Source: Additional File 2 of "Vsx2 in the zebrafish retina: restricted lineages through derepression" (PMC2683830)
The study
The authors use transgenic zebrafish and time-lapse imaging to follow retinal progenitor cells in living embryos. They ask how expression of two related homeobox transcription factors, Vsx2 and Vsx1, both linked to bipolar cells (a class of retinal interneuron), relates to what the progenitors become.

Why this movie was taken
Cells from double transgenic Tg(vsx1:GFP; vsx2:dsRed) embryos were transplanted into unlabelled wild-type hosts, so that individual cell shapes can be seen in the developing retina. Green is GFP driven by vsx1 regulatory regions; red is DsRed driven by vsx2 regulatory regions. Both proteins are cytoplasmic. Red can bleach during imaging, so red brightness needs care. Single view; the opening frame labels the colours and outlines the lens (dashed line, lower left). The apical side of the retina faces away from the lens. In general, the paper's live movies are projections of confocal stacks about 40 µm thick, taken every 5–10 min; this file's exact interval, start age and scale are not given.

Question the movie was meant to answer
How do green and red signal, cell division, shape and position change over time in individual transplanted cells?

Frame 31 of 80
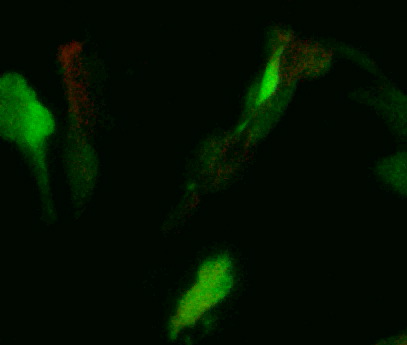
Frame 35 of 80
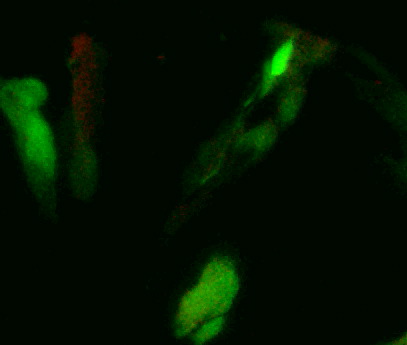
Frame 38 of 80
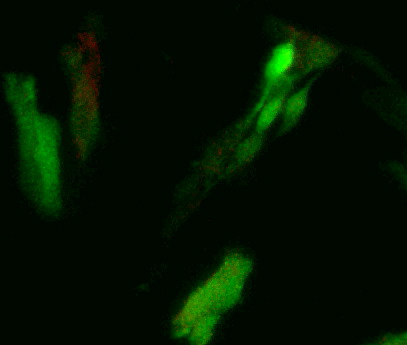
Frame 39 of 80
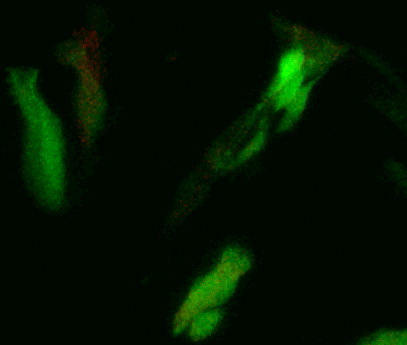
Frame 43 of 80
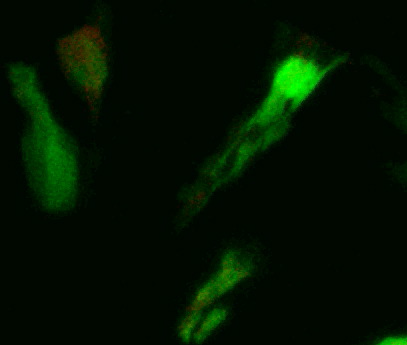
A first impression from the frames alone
The presumed axon terminal may already exist as a bead on the first vsx1-high cell, before that cell rounds. A small GFP-bright bead sits on the basal process of the first bright cell at frames 30-35. By eye it moves nearer the apical end, and by about frames 46-48 it is close to where fine strands converge and the flat swelling forms. This would fit a neuroepithelial basal process withdrawing to the nascent inner plexiform layer; vsx1:GFP bipolar cells are known to withdraw a distal process and branch there (PMC3607253). In between, at frame 43, the same bright cell fills into a ball just below the apical surface while keeping a basal extension. If that ball was a mitosis, the cell had begun neurite patterning before its last division and kept the process through it. Bead continuity between frames 35 and 46 is inferred, and the ball may be overlapping cells.

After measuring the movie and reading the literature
A retracting process tip, not a lasting terminal
In one column of cells, a bright dot on a lens-facing process is probably a process tip being pulled in; it is lost before the later axon-like swelling forms, and the "rounded dividing cell" seen afterwards first appears when three already visible cell bodies overlap in the image.

The tests this claim most needs came out against it or cannot be run. The bead could not be followed to the swelling, the rounded "cell" first appears as three bodies overlapping, and no nuclear, membrane or presynaptic marker or z-stack is available. Everything below rests on one bead in one column.

Young bipolar cells start stretched across the retina. The first reader saw a bead on the lens-side process of the first strongly green cell, proposed that it was the axon terminal in waiting, and suggested the cell then divided while keeping it.

The bead is real. In frames 30-37 a compact spot stands at least 5.8 robust sd above local texture in 8 of 8 frames, against 0 of 5 in frames 24-28. It moves from 185 to 150 px by frame 36, with a spot at 136 px in frame 37; drift along that axis is about zero. On Figure 5's clock and scale bar this is roughly 8 um in 70 minutes. A strand is stronger on its apical side in 5 of 8 frames, as a tip should be, but not in frames 30, 31 and 37. A path test did not tie it to the first bright cell: 0 of 8 frames beat the control maximum. Ownership is therefore inferred.

Continuity fails. The spot is lost at frame 38. The swelling is at 147-160 px from frames 46-48, where usually two, sometimes three strands run just above it. Drift-corrected, the last spot is 14-21 px nearer the apical side, so the bead was not seen to stop at the layer.

The ball has a simpler origin. Three bright bodies in frame 38 become one object in frame 39, 1.9 times the area of the largest, while total green is unchanged (4678, 4676); signal leaves the deeper bin and enters the shallower one. The centre then saturates, so a hidden division at frames 41-48 remains possible but is not shown.

The paper uses this movie for apical division followed by GFP rise, with marked divisions near frames 10-16; neither bead nor swelling is marked in Figure 5. Withdrawal itself is in print: PMC3607253 shows vsx1:GFP basal processes retracting in about 1.8 hours before branching in the nascent layer. None of the other four movies can test the bead.

Verdict: a moving bead is confirmed, its reading as a withdrawing tip is likely (75%), and "terminal already in place" and "kept through mitosis" are not supported. An overshoot of the layer is left at about 10%.

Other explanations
1. First reader's full case (one bead becomes the terminal and is kept through mitosis), ~3%. For: final level is within ~21 px. Against: lost at frame 38, last seen apical of the swelling, ball explained by merging.
2. Bead persists as terminal, no mitosis, ~10%. For: convergence at frame 41 near the last spot. Against: same loss; 2-3 strands reach the swelling.
3. Bead belongs to another labelled cell's structure that is not a withdrawing process, or is debris or chance overlap, ~15%. For: projection; path test gives no support for ownership by the first cell. Against: strand seen to reach it in frames 34-35, steady movement along the column.
4. Drift, splice or noise, ~1%. Against: axial drift ~0 px over frames 30-37; the field jumps at frames 2, 18 and 60-61 lie outside.
5. Frame 39-43 ball is one cell's mitosis, ~10%. For: rounded outline; true divisions at frames 15-17 give balls too. Against: 1.9-fold area jump in one frame at unchanged total signal, three bodies just before.
(Rival 5 is independent of the others; 1 is a special case of bead persistence.)

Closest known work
Nearest, PMC3607253 (opened by passages): vsx1:GFP cells transplanted to wild type; basal processes reach the basal surface, retract in about 1.8 h (n = 10 cells) and axons collect, condense and branch in the nascent inner plexiform layer; an axon reporter is bright in retracting processes. Same line, assay and behaviour. Left as new: only a GFP bead near the moving tip and a possible overshoot, each n = 1; I could not see that paper's movies, so even these may be visible there.
PMC2683830 (source): division before GFP rise.
PMC5249142 (opened): mitosis in retinal cells already expressing differentiation markers, mainly horizontal precursors; not bipolar neurites.
PMC9208757 (opened): horizontal progenitors round up and divide en route; other cell type.
Memory only, a lead and not a test: Engerer and colleagues, EMBO J 2017, on bipolar progenitors dividing at varied differentiation states; not found in searches and a guessed id was not in the open collection.

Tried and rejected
Bead continuity to frames 46-48: fails at frame 38; ambiguous from 39. Ownership by the first bright cell, least-cost path with same-depth controls: no support, 0 of 8 above control maximum. Tip test, apical v basal strand contrast: 5 of 8 for, 3 of 8 against. Single-cell mitosis at 39-43 by area, summed signal and axial redistribution: rejected as the cause of the sudden ball, not as a later event. Positive control for mitotic balls, frames 15-17, gives ~31-38 px axes at low thresholds on faint cells, plus larger merged outlines, so size was not used. Left-column registration moves -44.7 px by frame 59 because its cells move; not used as a landmark. Central signal falls 5590 to 3665 at frames 49-50 while the left column does not; cause unknown, so counts across frame 50 were not used. Cannot be run here: bead tracking in z-stacks, nuclear marker for mitosis, presynaptic marker.

